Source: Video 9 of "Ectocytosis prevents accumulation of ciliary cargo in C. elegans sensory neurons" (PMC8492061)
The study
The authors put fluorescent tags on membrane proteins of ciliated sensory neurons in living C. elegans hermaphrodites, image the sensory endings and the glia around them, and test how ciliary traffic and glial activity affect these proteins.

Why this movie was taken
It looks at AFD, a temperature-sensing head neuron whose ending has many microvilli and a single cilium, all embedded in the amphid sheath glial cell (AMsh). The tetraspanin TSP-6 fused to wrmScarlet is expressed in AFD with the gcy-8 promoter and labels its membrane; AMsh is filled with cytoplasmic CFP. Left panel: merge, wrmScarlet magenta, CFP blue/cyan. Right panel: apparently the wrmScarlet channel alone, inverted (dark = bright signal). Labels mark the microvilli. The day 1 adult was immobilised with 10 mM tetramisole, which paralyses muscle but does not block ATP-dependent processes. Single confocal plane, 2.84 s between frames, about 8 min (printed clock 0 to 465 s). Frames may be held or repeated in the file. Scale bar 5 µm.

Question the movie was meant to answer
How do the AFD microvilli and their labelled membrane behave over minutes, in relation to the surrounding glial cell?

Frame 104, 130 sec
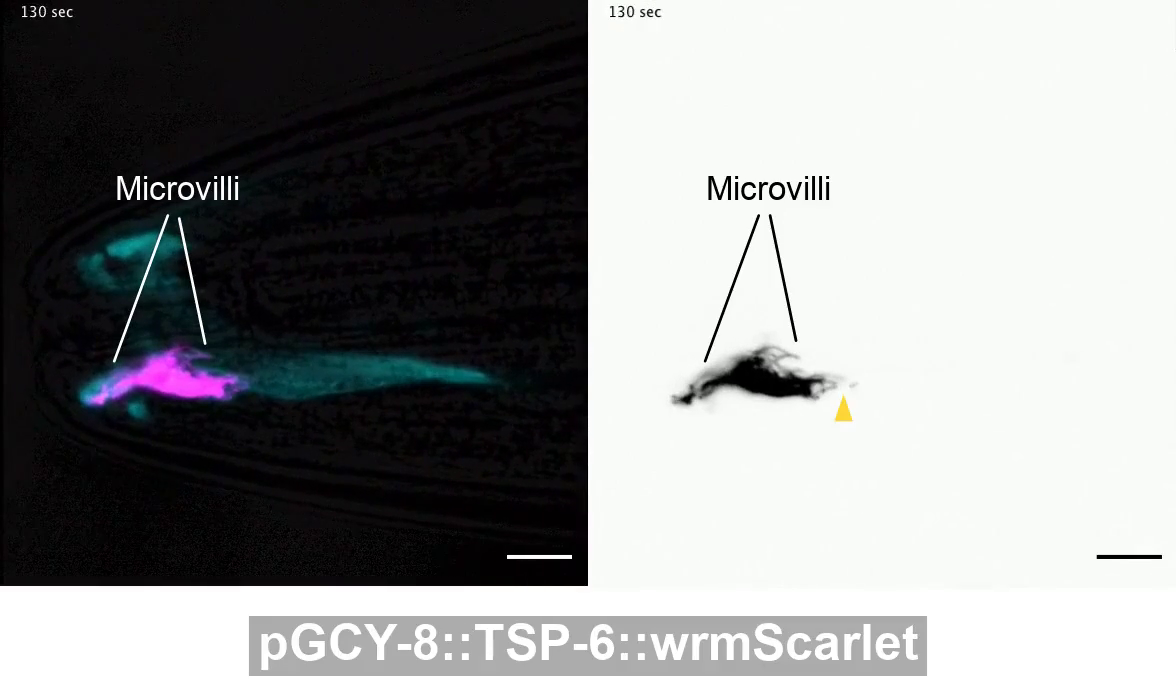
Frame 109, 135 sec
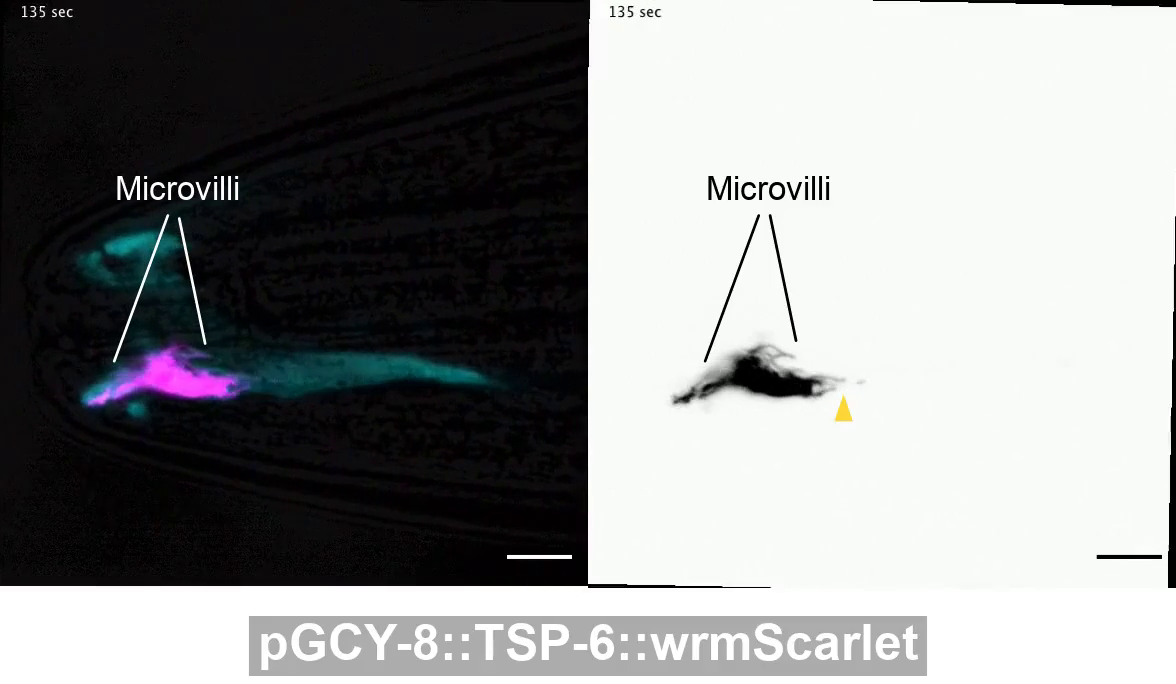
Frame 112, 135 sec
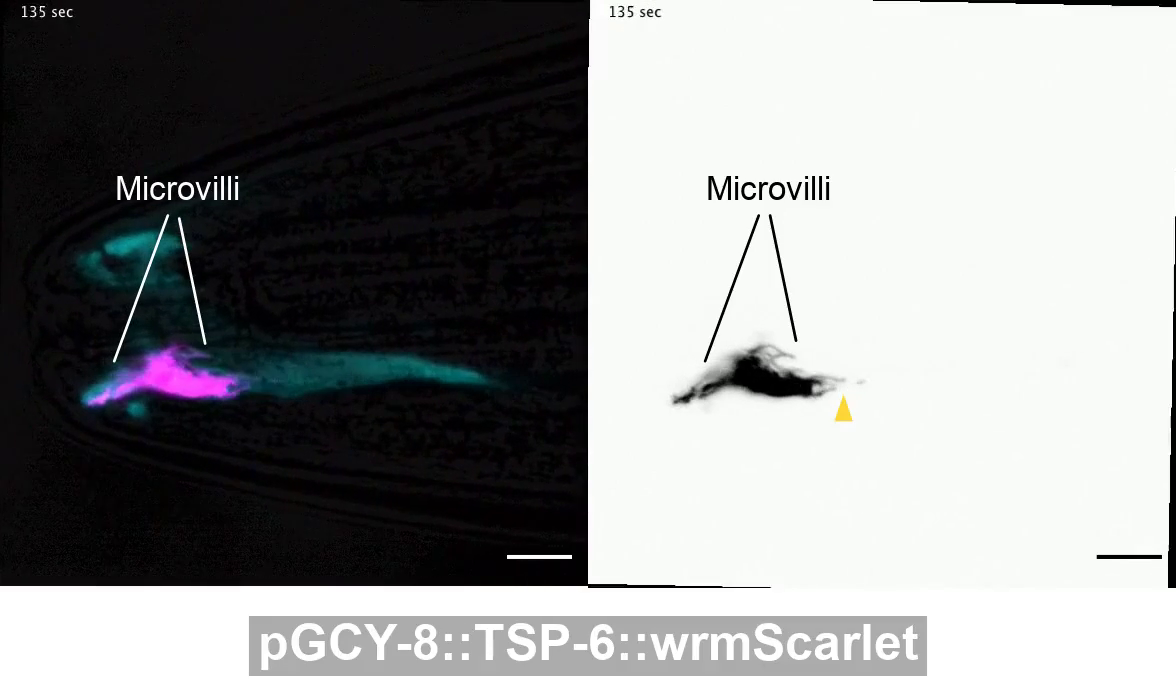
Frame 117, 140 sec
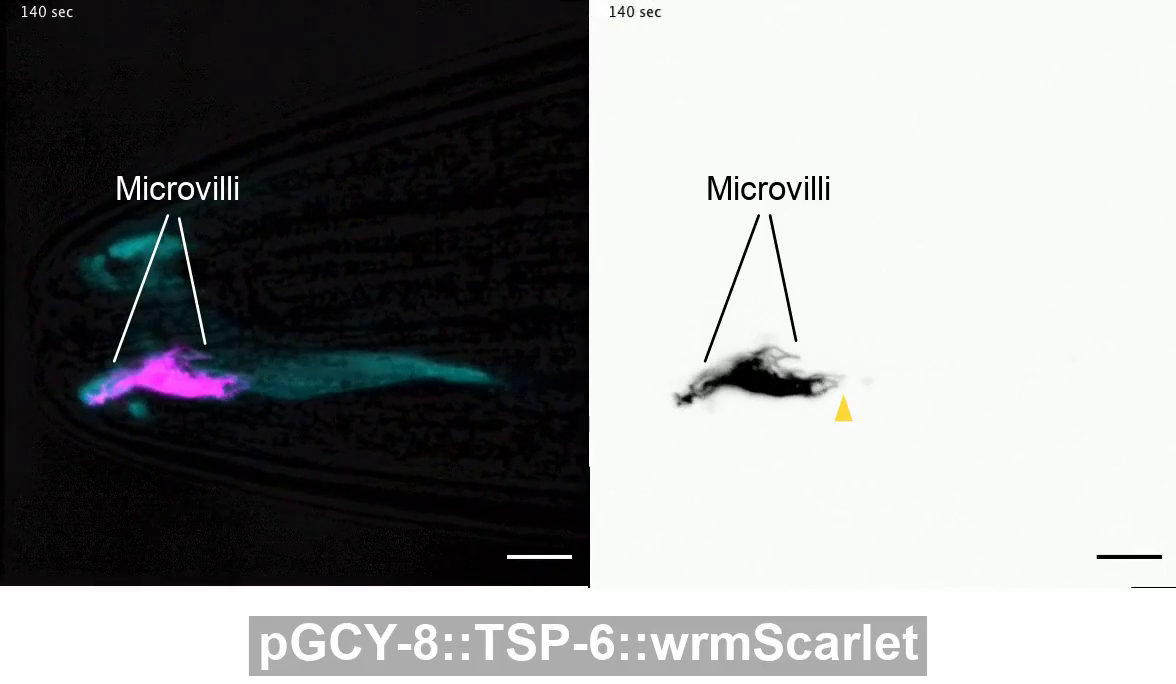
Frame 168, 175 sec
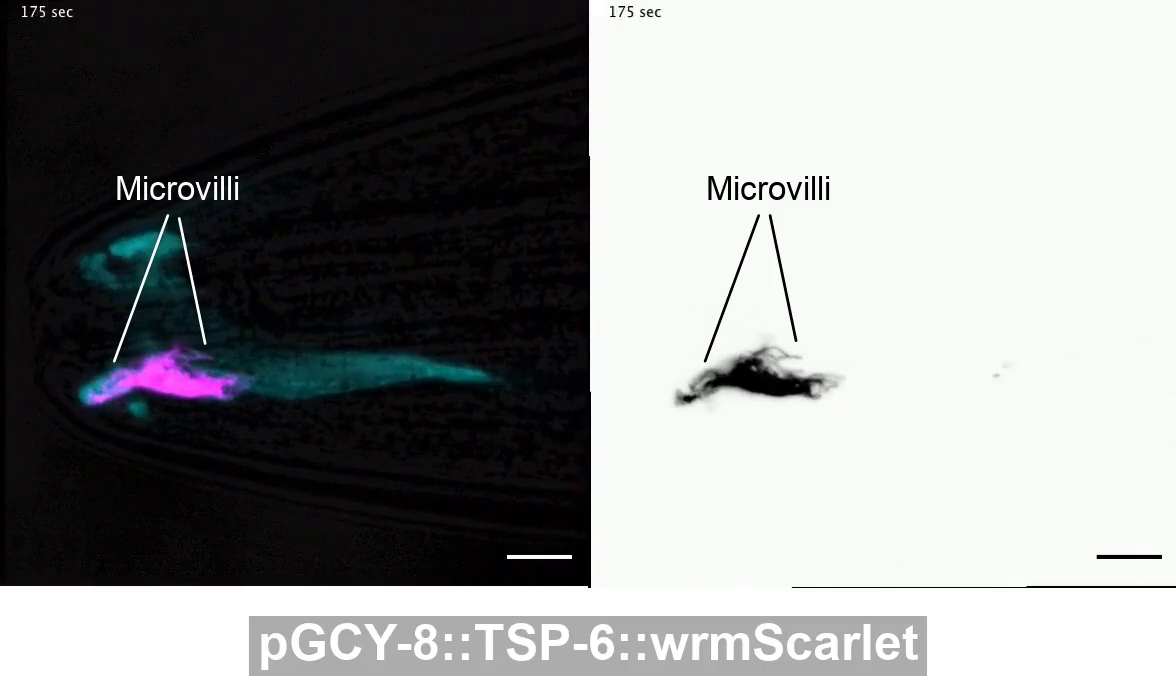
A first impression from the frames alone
The long microvillus grows along nearly the same path the released AFD piece had taken. Seen: the piece that appeared at 130 s left from the lower rear microvilli, crept straight back, then veered toward the upper side of the glial process around 160 s. From about 290 s one rear microvillus extends from nearly the same site along nearly the same line, and by 435-465 s its tip curves the same way at about the place where the piece had veered (estimated by eye from aligned frames). Inference: both may follow a preformed route, such as a glial channel or invagination, or a thin tether left after the break. Alternatively, the piece was the visible end of a long microvillus whose shaft was out of plane. Microvillar shape is known to depend on the surrounding AMsh, so a glia-set route is plausible. The notes treat the two events as unrelated.

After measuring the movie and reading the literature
Fragment and later microvillus take measurably different paths
In one worm, a long finger of a temperature-sensing neuron grew out near the spot a fragment had left minutes earlier and in the same general direction, but in this single pair of events the two paths differ by more than the measuring error and match no better than chance.

First, what came out against the finding. Its own stated refutation was that after registration the two paths differ by more than localisation error. They do. In the single pair available, the fragment runs 0.4-0.5 um above the later microvillus over the first micrometre, against a scatter of about 0.1 um, and usually only 2 of 7 matched positions agree within 2 px. The two other tests, 3D imaging of a glial pocket and counting path re-use over many events, cannot be run on this material.

AFD's ending is a tuft of microvilli buried in the glial cell AMsh. A bright piece leaves the lower rear of the tuft at about 125-130 s, creeps back about 3 um, then rises and speeds away. From about 295 s a microvillus extends from nearly the same place by about 5.4 um, its end turning upward after frame 369. Both events are real, and the source paper labels both.

The resemblance is general: nearby origin, same direction, one crossing, both turning up. RMS separation is about 0.3 um with the AFD core as reference and 0.35-0.45 um with the posterior glia as reference. That is closer than the median random route, but 17-25% of random routes inside the glial outline do as well, and a line along the glial axis fits each path about as well as they fit each other. The lower border of AMsh rises toward the rear, so an upward turn is expected. The measure can detect tighter agreement: puncta passes on the upper side agree within 2-3 px.

Special mechanisms are not supported. A matched measurement that reads 15-25 grey levels for the later microvillus reads 0.4-0.6 behind the departing piece, so no visible tether, within the limits of a clipped display. The distal shaft shifted sideways as it grew, which argues against a tight tunnel. Focus changed late in the movie, so a wide or shifting pocket is not excluded; I give it 7%.

Other movies offer no equivalent (0 of 3). The paper's text and Figures 2, 2-S2, 3, 6, 6-S1, 6-S2, 7 and 9 show no path comparison. Raiders et al. is the nearest work opened and describes fragment release and rearward transport.

Seen: two events near one prong with similar direction and distinct paths. Untested: any cause. The best reading, inferred, is two unrelated events running along the same narrow glial process. The claim covers this one pair only.

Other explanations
1) Preformed glial pocket reused by the microvillus (about 8%). For: same prong region, crossing, similar upward turn, RMS below the random median. Against: 0.4-0.5 um gap over the first micrometre, larger after local glial registration; the piece zigzags while the shaft is straight; the distal shaft (x310-318) moved 3-6 px sideways between frames 355 and 373 while its base stayed put. Decisive test, a glial membrane marker in 3D, cannot be run here.

2) Thin tether left behind (about 3%). Against: with a matched measure the strip behind the prong peaks at 0.4-0.6 grey levels in frames 138-164, against 15-25 for the later microvillus and 0.0 in earlier frames. The 0.4-0.6 rise sits at varying rows and is compression-level. The display clips faint signal, so a very dim tether is not excluded.

3) The piece was the visible end of an out-of-plane microvillus (about 7%). For: one plane, abrupt appearance. Against: the spot goes on past x354, over 7 um behind the ending, with nothing attached (identity after frame 161 is ambiguous). Not testable without z-stacks.

4) The extension is an existing microvillus drifting into focus (about 7%). For: focus change is real. Against: the tip advances progressively over 165 s with the shaft visible throughout.

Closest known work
Nearest: PMC8079151 (Raiders et al. 2021, opened, passages). Same: AFD microvillar fragments separate (0.8/min) and travel rearward in AMsh at about 1.05 um/s. Differs: the passages read do not relate a fragment's path to later microvillus growth.

PMC8492061 (source, opened): reports scission and microvillus elongation as separate events in this same movie.

PMC12675366 (opened, passages): review of AFD fragment shedding and glial control of microvillus shape through KCC-3; no shared route.

PMC11217292 (opened, passages): puncta released in sequence from neurite tips into glia; no regrowth along a released piece's path.

PMC5895750 (abstract only): slender protrusions in glial or synaptic pockets in general.

What is left as new: nothing established. Only the untested idea that a released fragment's route is later reused.

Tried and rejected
A first core registration used a wrong mask and failed; redone. The first piece position merged with the microvilli and was re-localised from (263.5,382) to (265,384.5); this slightly lowered the RMS. A third registration on posterior AMsh alone increased the offset; its x-shift of 4-6 px and r~0.95 suggest glial deformation or focus change, so it is a bound, not a better estimate. The first tether test lacked a matched control; repeated with one. Video 6 rejected as a second case. Side observation, not pursued: some puncta appear to move forward toward AFD and then back out (frames 216-302); identity between frames is not certain.

